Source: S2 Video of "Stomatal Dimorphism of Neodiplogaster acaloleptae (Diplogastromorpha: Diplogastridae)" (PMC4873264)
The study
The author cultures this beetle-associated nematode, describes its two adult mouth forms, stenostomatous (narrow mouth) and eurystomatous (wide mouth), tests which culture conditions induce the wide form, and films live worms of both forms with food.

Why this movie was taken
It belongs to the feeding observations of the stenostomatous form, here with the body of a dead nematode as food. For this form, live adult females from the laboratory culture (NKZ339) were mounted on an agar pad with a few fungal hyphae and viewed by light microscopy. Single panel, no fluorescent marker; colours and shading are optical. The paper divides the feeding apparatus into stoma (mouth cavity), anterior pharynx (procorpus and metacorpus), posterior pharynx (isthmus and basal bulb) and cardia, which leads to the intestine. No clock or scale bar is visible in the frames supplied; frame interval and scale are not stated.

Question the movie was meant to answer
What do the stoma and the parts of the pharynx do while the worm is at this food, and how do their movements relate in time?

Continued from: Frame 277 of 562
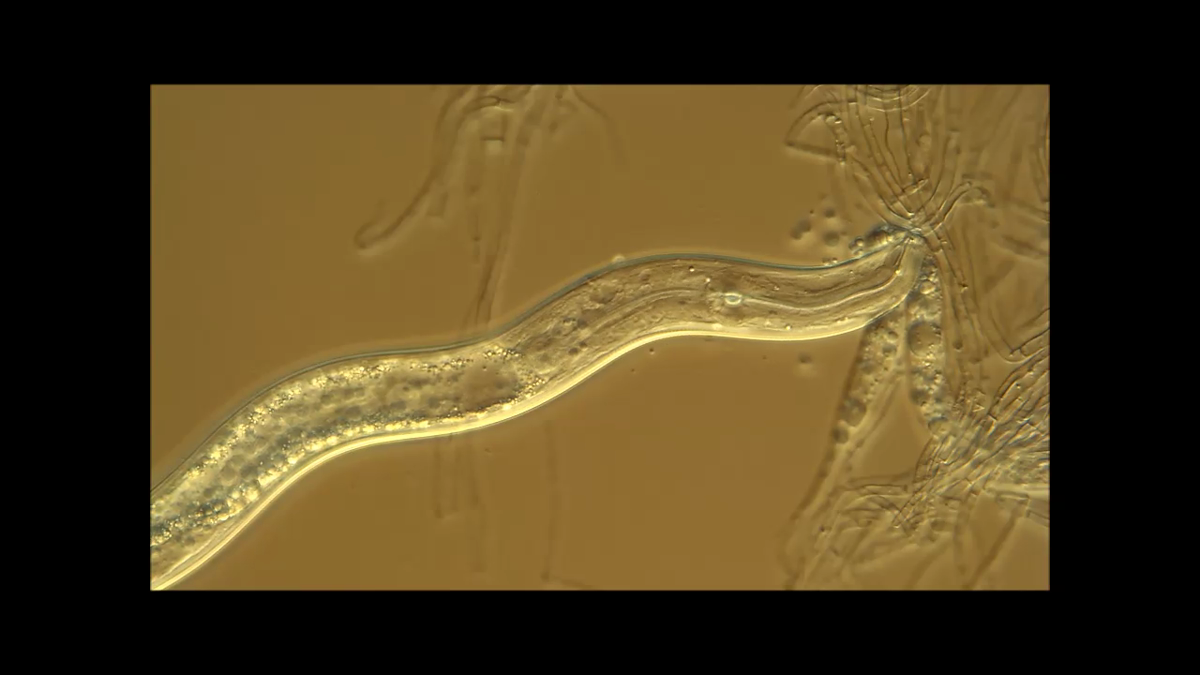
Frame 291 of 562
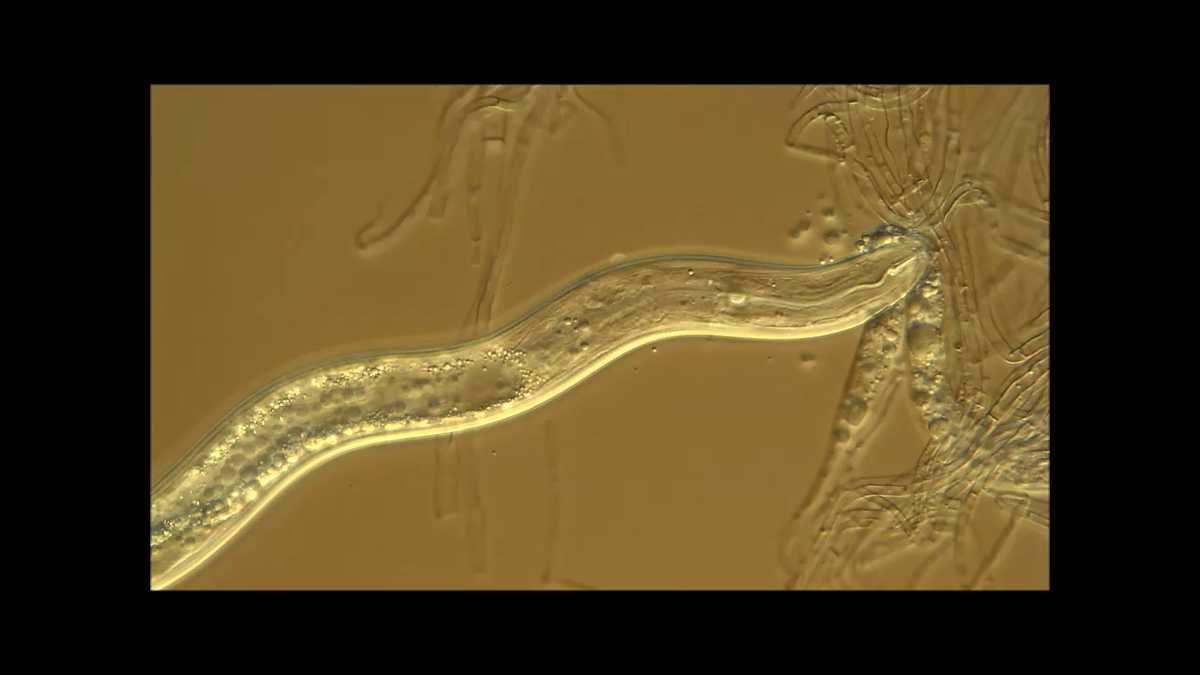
The female is reversing the head bend of the last interval. Her stoma swings from steeply across the body back toward its axis, slowly at first and mostly in the final third, while the lips stay at the food and the trunk stays still. The body-wall muscle on the concave side is probably relaxing as the opposite side shortens.

The metacorpus closes early, by frame 280, ending the stroke that began as the bend was completed, and then stays a low cup to the end. This is a longer rest than between the strokes made with a still head. With closure the stoma base slides back and the smooth procorpus lining becomes wavy, as in earlier strokes. The wave then deepens into a sharp S as the head swings although the metacorpus does not change, so part of the folding comes from the unbending itself, which gives the flexible tube slack.

The basal bulb shifts while the metacorpus is open and does not make the late movement seen after some earlier strokes. Neither a tooth stroke nor a bolus is resolved.

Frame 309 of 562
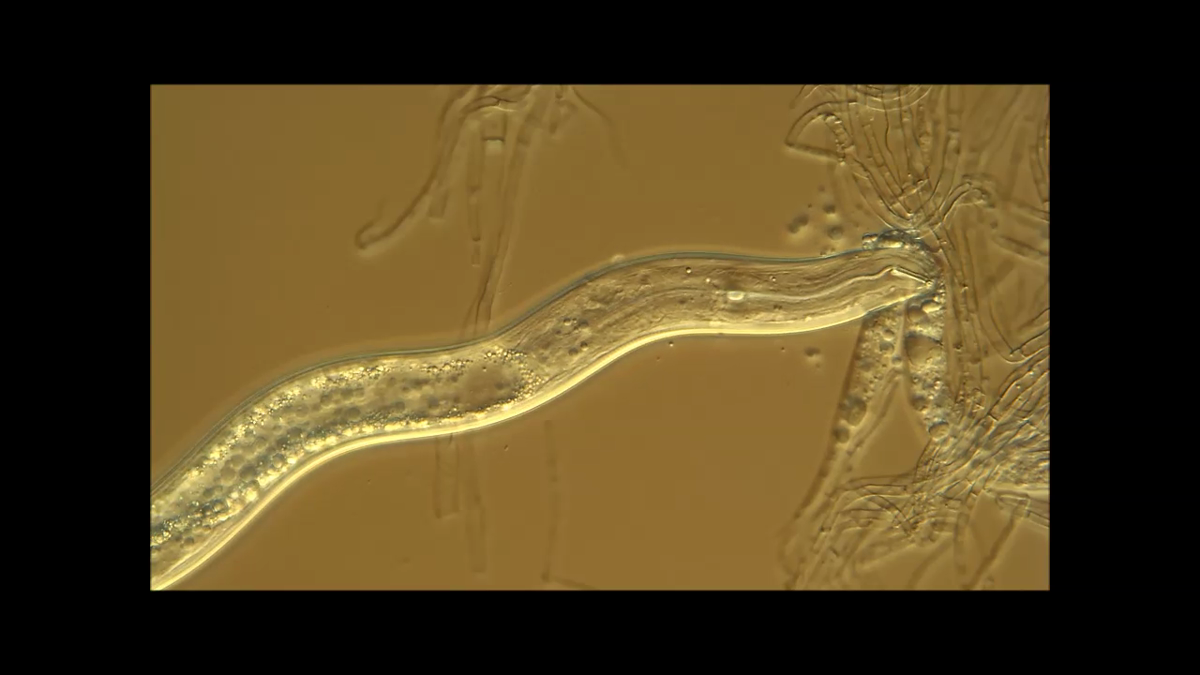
The female carries her head swing through the body axis to the opposite side, so her lips turn from the hyphal tangle toward the droplet-filled food while her trunk stays put. Most of the turn comes in the second half, probably as body-wall muscle shortens on the newly concave side. The unbending and this turn form one sweep that re-aims the mouth.

Only one pump stroke falls in the sweep. At frames 296–298 the metacorpal lining opens from a cup to a ring with a darker centre, about 20 frames after the previous opening and twice the interval seen while the head was still. The procorpus fold smooths out and the stoma base shifts forward with it; the cup then returns as the base moves back and the procorpus bends again. This is the pairing seen in earlier strokes, so the swinging head slows the pump without uncoupling stoma and metacorpus.

The rear of the basal bulb opens only while the metacorpus is open. The stoma ends as a straight, rigid-looking tube hinged at the bent procorpus. No tooth stroke or bolus is visible.

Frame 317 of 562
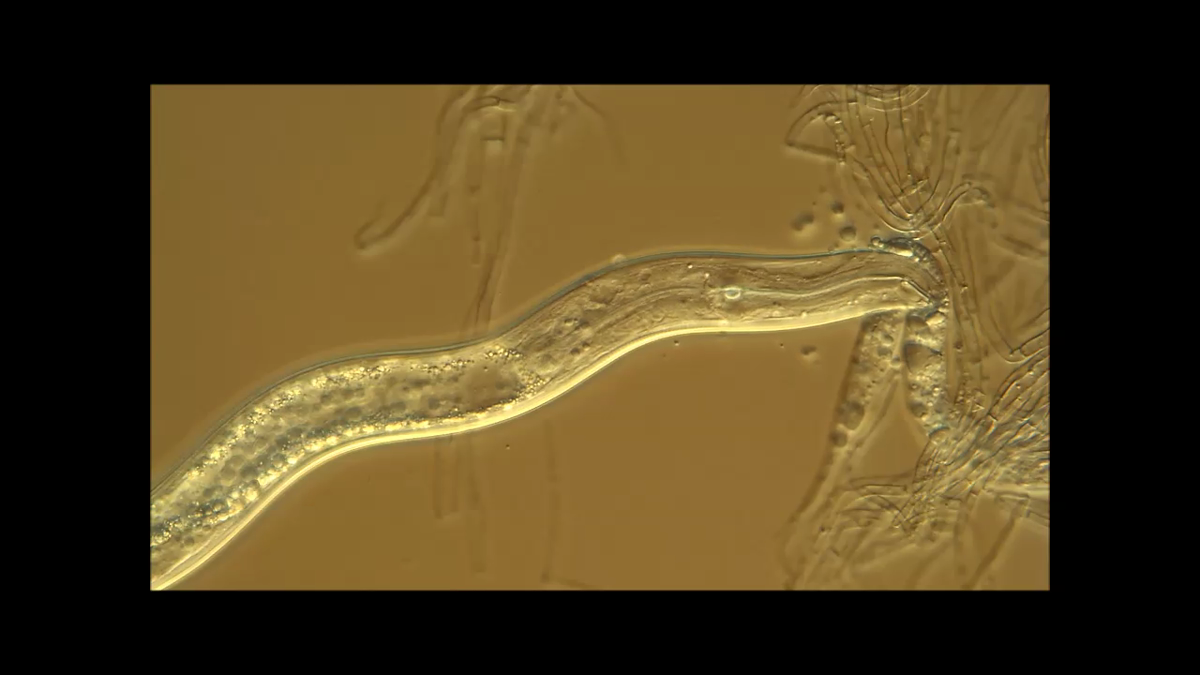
The metacorpus opens again as the female finishes turning her lips into the droplet-filled food. Its lining stays a low cup through most of the interval, begins to round near the end, and finishes as a ring with a darker centre, as expected if radial muscles are pulling the lumen open. This is again about 20 frames after the previous opening, so the slow rhythm continues while the head works.

Over the same last steps the stoma base moves forward and the wavy procorpus lining straightens into a smooth curve, the pairing seen in earlier strokes. The procorpus is already nearly smooth while the metacorpus is only partly round, which agrees with stoma advance starting with the stroke or a frame ahead of it. The head also bends further, steepening the stoma, and could itself be drawing out some of the slack.

The rear of the basal bulb shifts with the opening. The ring has not yet closed, so this is an opening phase. No tooth stroke or bolus is resolved.

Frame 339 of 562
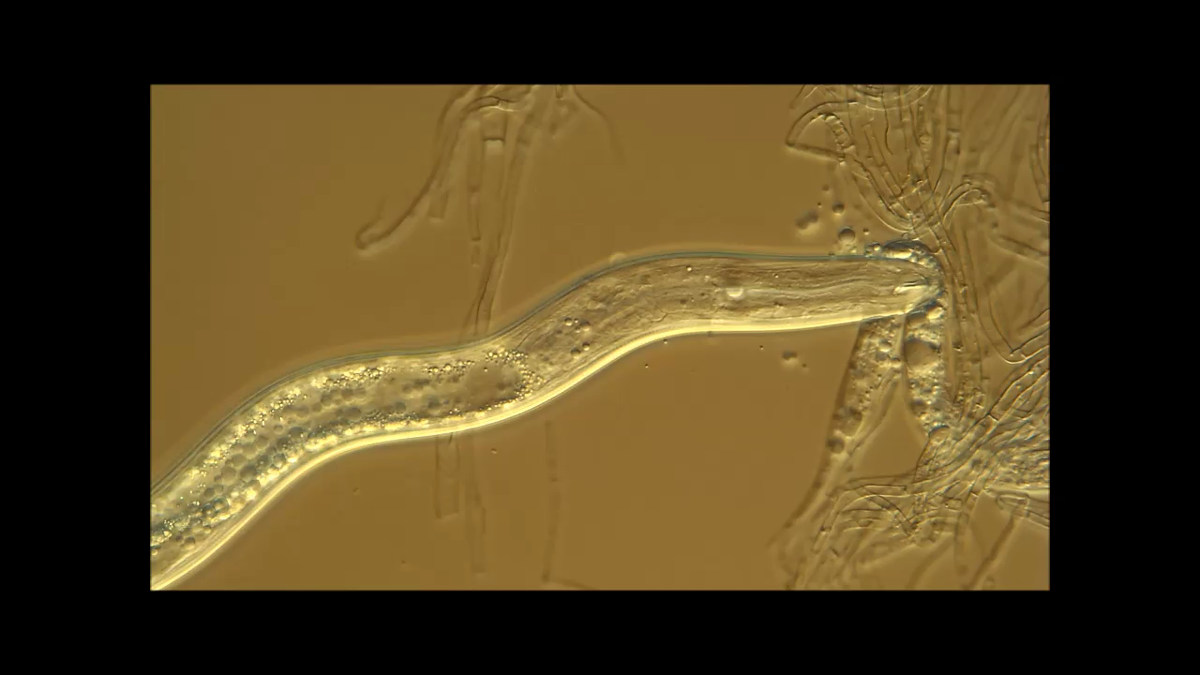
The female unbends her head and returns her stoma almost to the body axis, ending the sideways reach toward the droplet-filled food while her lips stay among the material. The stoma remains steep at first, then swings back mostly within a few frames near mid-interval. The body-wall muscles of the concave side are probably relaxing as those opposite shorten; the trunk stays still.

Before this swing the metacorpus closes: its ring becomes a low cup, completing the stroke, and the stoma base shifts slightly back at the same time. The waves that later form in the procorpus are less informative, since unbending the head alone would give this flexible tube slack.

A second stroke follows near frame 335, about 18 frames after the previous opening. The lining becomes a paler, taller ring for about one frame and is a bright cup again in the next, while the rear of the basal bulb shifts in the same frame. Focus is moving slowly off the procorpus, but that cannot produce so quick a reversal. The stoma's final bright wedge reflects the new level and is not a tooth movement. No bolus passes the isthmus, and the food droplets keep their places.

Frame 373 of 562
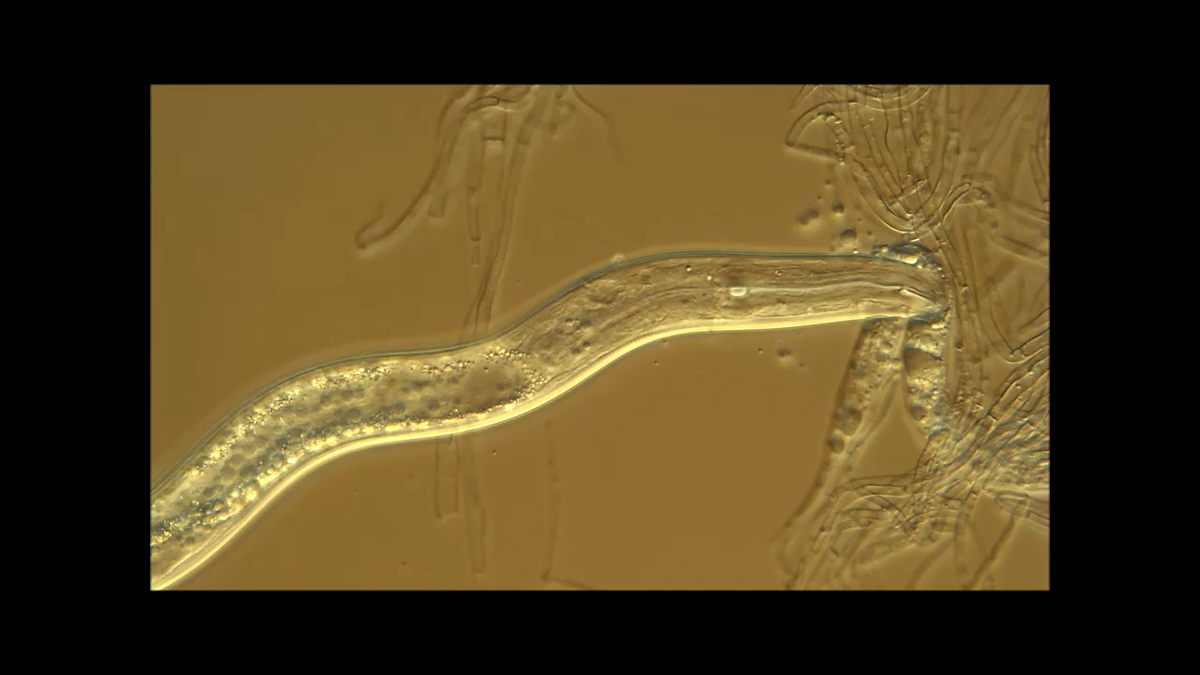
The female sweeps her lips across the food once more. Her stoma first tilts toward the hyphal tangle, then swings back through the body axis and ends angled toward the droplet-filled material. The stoma base stays almost in place while the lips travel, so the rigid tube pivots at its joint with the procorpus. Head muscles probably shorten alternately on opposite sides, with the trunk still. With the earlier swings, this looks like repeated side-to-side probing or scraping rather than a single re-aiming.

Two pump strokes occur during the sweep, at frames 352–354 and 368–370. In each the metacorpal cup becomes a ring with a dark centre for about three frames; focus has sharpened on the second, which is clearly taller before it closes again. They are 16 to 18 frames apart, so the slow rhythm persists, with long closed phases during which the head moves freely. The procorpus is a single line and smooths as the metacorpus opens.

The basal bulb shifts only while the metacorpus is open, without the late movement seen in some faster strokes. Neither a tooth stroke nor a bolus is resolved.

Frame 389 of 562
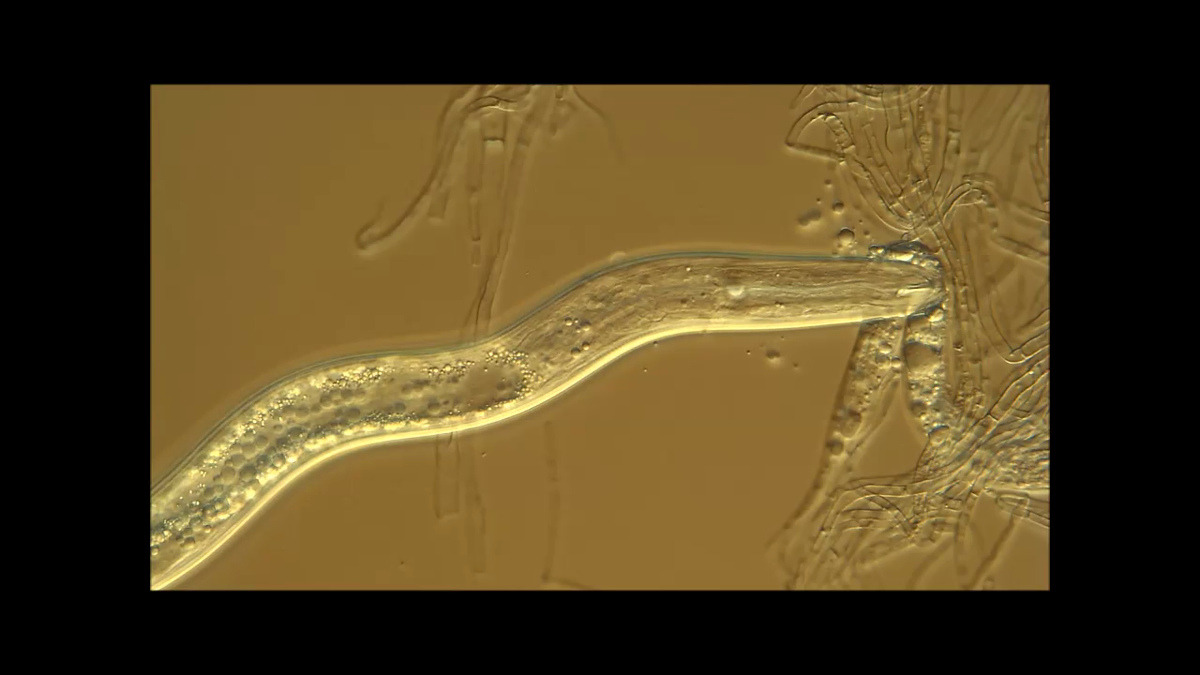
The female swings her stoma back toward the body axis, ending the tilt toward the droplet-filled food. Most of the turn comes in the first third; after that the rigid tube stays nearly in line, its lips still among the material. Head muscles on the formerly shortened side are probably relaxing as their opposites take up tension, while the trunk stays still. This extends the side-to-side probing or scraping, with the pivot again at the stoma-procorpus joint.

The metacorpus closes from the last stroke and makes one more, at frames 383–385, where its cup opens into a ring with a dark centre and closes within three frames. That is about 15 frames after the one before, so the intervals shorten as the swinging ends. A slow focus shift fades the procorpus and sharpens the food droplets and intestinal granules, but it does not reverse with the stroke.

That shift also makes the stoma a bright wedge, so its brightening is not a tooth stroke. The rounded bodies around the posterior pharynx keep their arrangement, and no bolus passes.

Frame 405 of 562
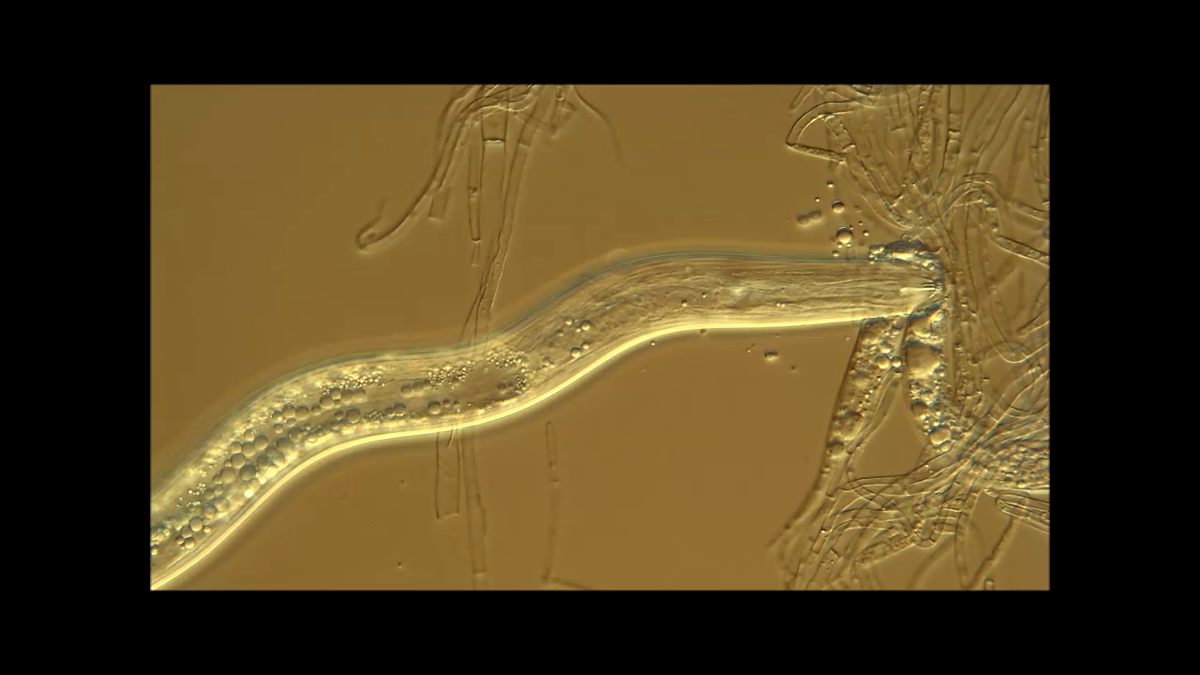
The female stops her side-to-side head work and pumps faster. Her stoma stays almost in line with the body and her lips remain against the food, while the metacorpus strokes at about frames 392 and 400, only eight frames apart and half the interval seen during the swings. Focus climbs steadily toward one surface of the worm, so the metacorpal cup becomes a faint patch, but at each stroke that patch dims, widens and then recovers, which a steady drift cannot do.

The stoma base, seen as the rear of a bright wedge, slides forward with the stroke at 400 and back about a frame after the metacorpus closes. The rounded bodies shift forward with the basal bulb and return two or three frames later than the metacorpus, so the late posterior movement, absent during the swings, is back. This fits fluid being passed on from the metacorpus to the intestine, although none is seen.

Fine refractile lines fanning at the lips are probably the rugae, the ribs of the mouth-opening cuticle (known from the genus, PMC10119125), not a tooth movement. The intestine shows large, smooth droplets and clusters of finer granules. They keep their order, so they are probably stores, and not a moving meal.

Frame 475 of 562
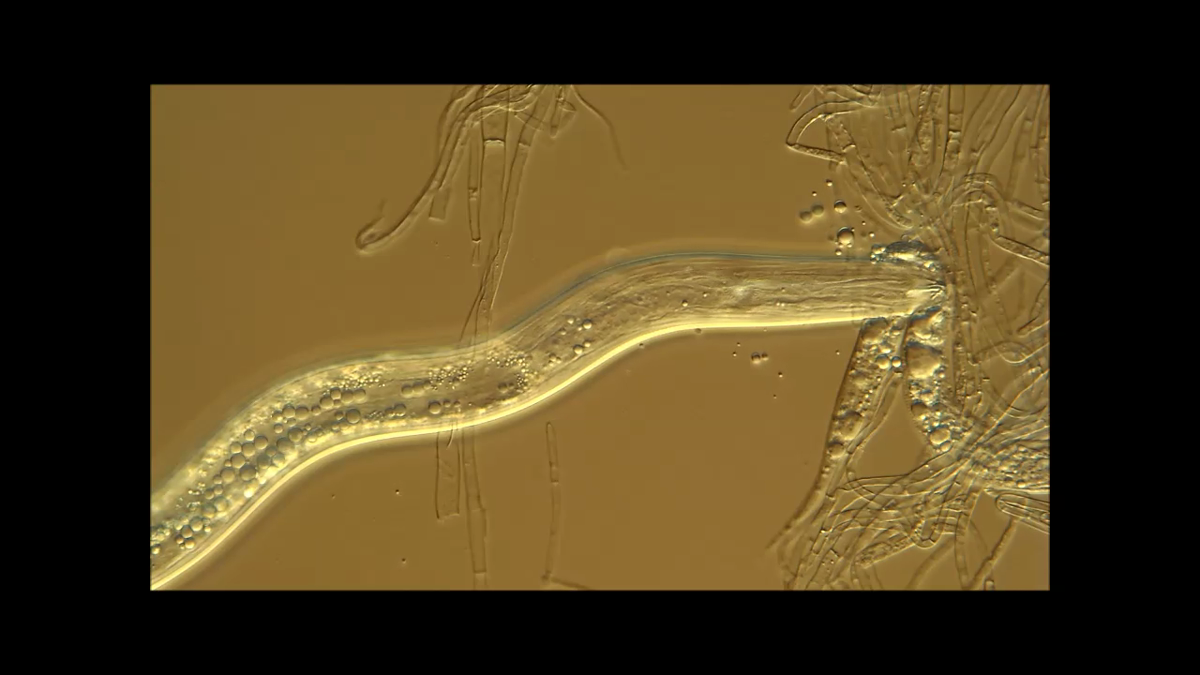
The female holds her head still and pumps steadily. Eight metacorpal strokes occur, at about frames 409, 417, 427, 437, 445, 455, 464 and 472, eight to ten frames apart. The view is near the body surface, so each appears as a brief dimming and widening of the metacorpal patch for about three frames; the hyphae show no such rhythm. Head swinging and fast pumping thus alternate, probably because the female either works the food with her lips or draws fluid from it.

The parts keep a repeated order. The stoma base, at the rear of the bright wedge, slides toward the lips within half a frame of metacorpal opening, and the basal bulb begins to move almost as early. The metacorpus closes first, the stoma base slides back about one frame later, and the bulb, with its rounded bodies, returns after two or three frames. Staggered closure from front to back would push fluid toward the intestine. In C. elegans the corpus also relaxes before the isthmus (PMC4791602).

The fine ribs at the lips persist, and no tooth stroke is resolved. The large intestinal droplets keep their arrangement and no bolus is seen. Small free particles outside the body drift slightly, none toward the mouth.

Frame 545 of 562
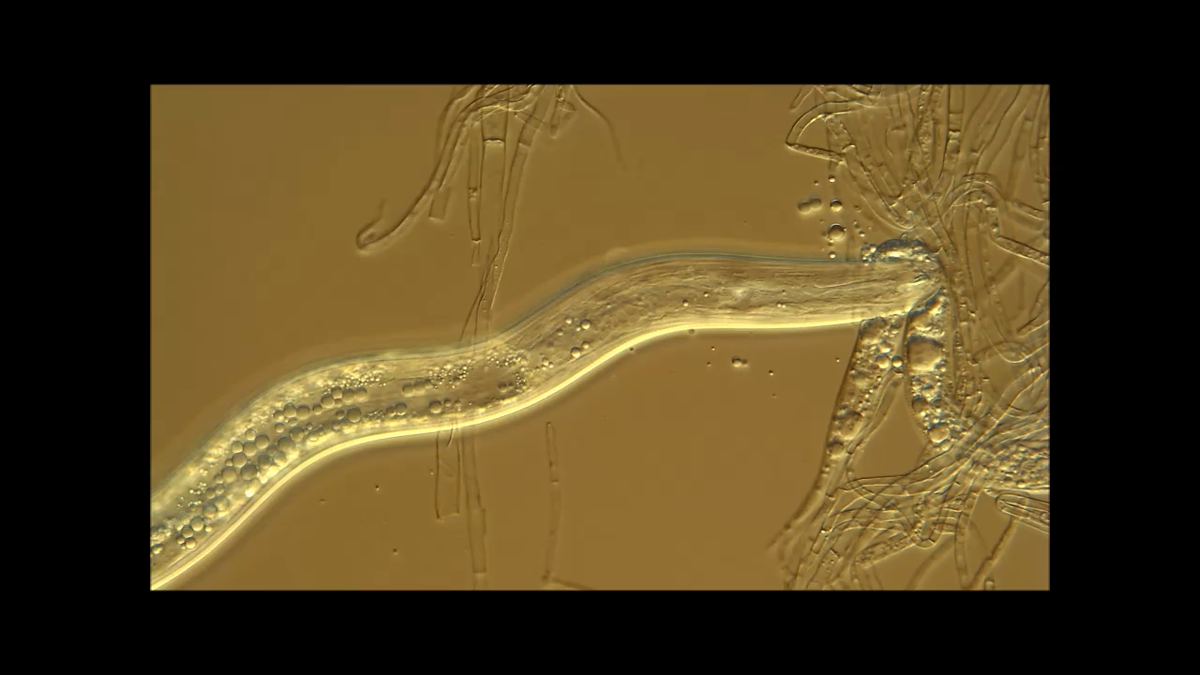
The female goes on pumping with her head still, then stops pumping as she starts to work her head again. Six metacorpal strokes come at about frames 481, 491, 498, 503, 509 and 517, the middle ones only five to seven frames apart. At 498–499 a large arched outline appears around the metacorpal patch for two frames while the hyphae, head and lips stay unchanged, so this is probably a deep stroke, with the muscular bulb bulging. The stoma base slides forward and the basal bulb shifts with these strokes, the bulb usually returning later than the metacorpus.

From about frame 522 the stoma tilts toward the hyphal side and stays tilted, while her trunk stays still. Body-wall muscle near the head on that side is probably shortening. The clump of material against that side of her lips shifts outward with the turn, so the head is mechanically loading the food, which supports probing or scraping in bouts.

After the stroke at 517 the metacorpal patch stays closed for about 24 frames, and only one stroke follows, at frames 541–543. The rounded bodies hardly move in that time. Pumping therefore falls away as the head moves, as it slowed in the earlier bout. The lip ribs fade as the head turns, probably by tilting out of focus, so no tooth stroke can be read. No bolus passes.

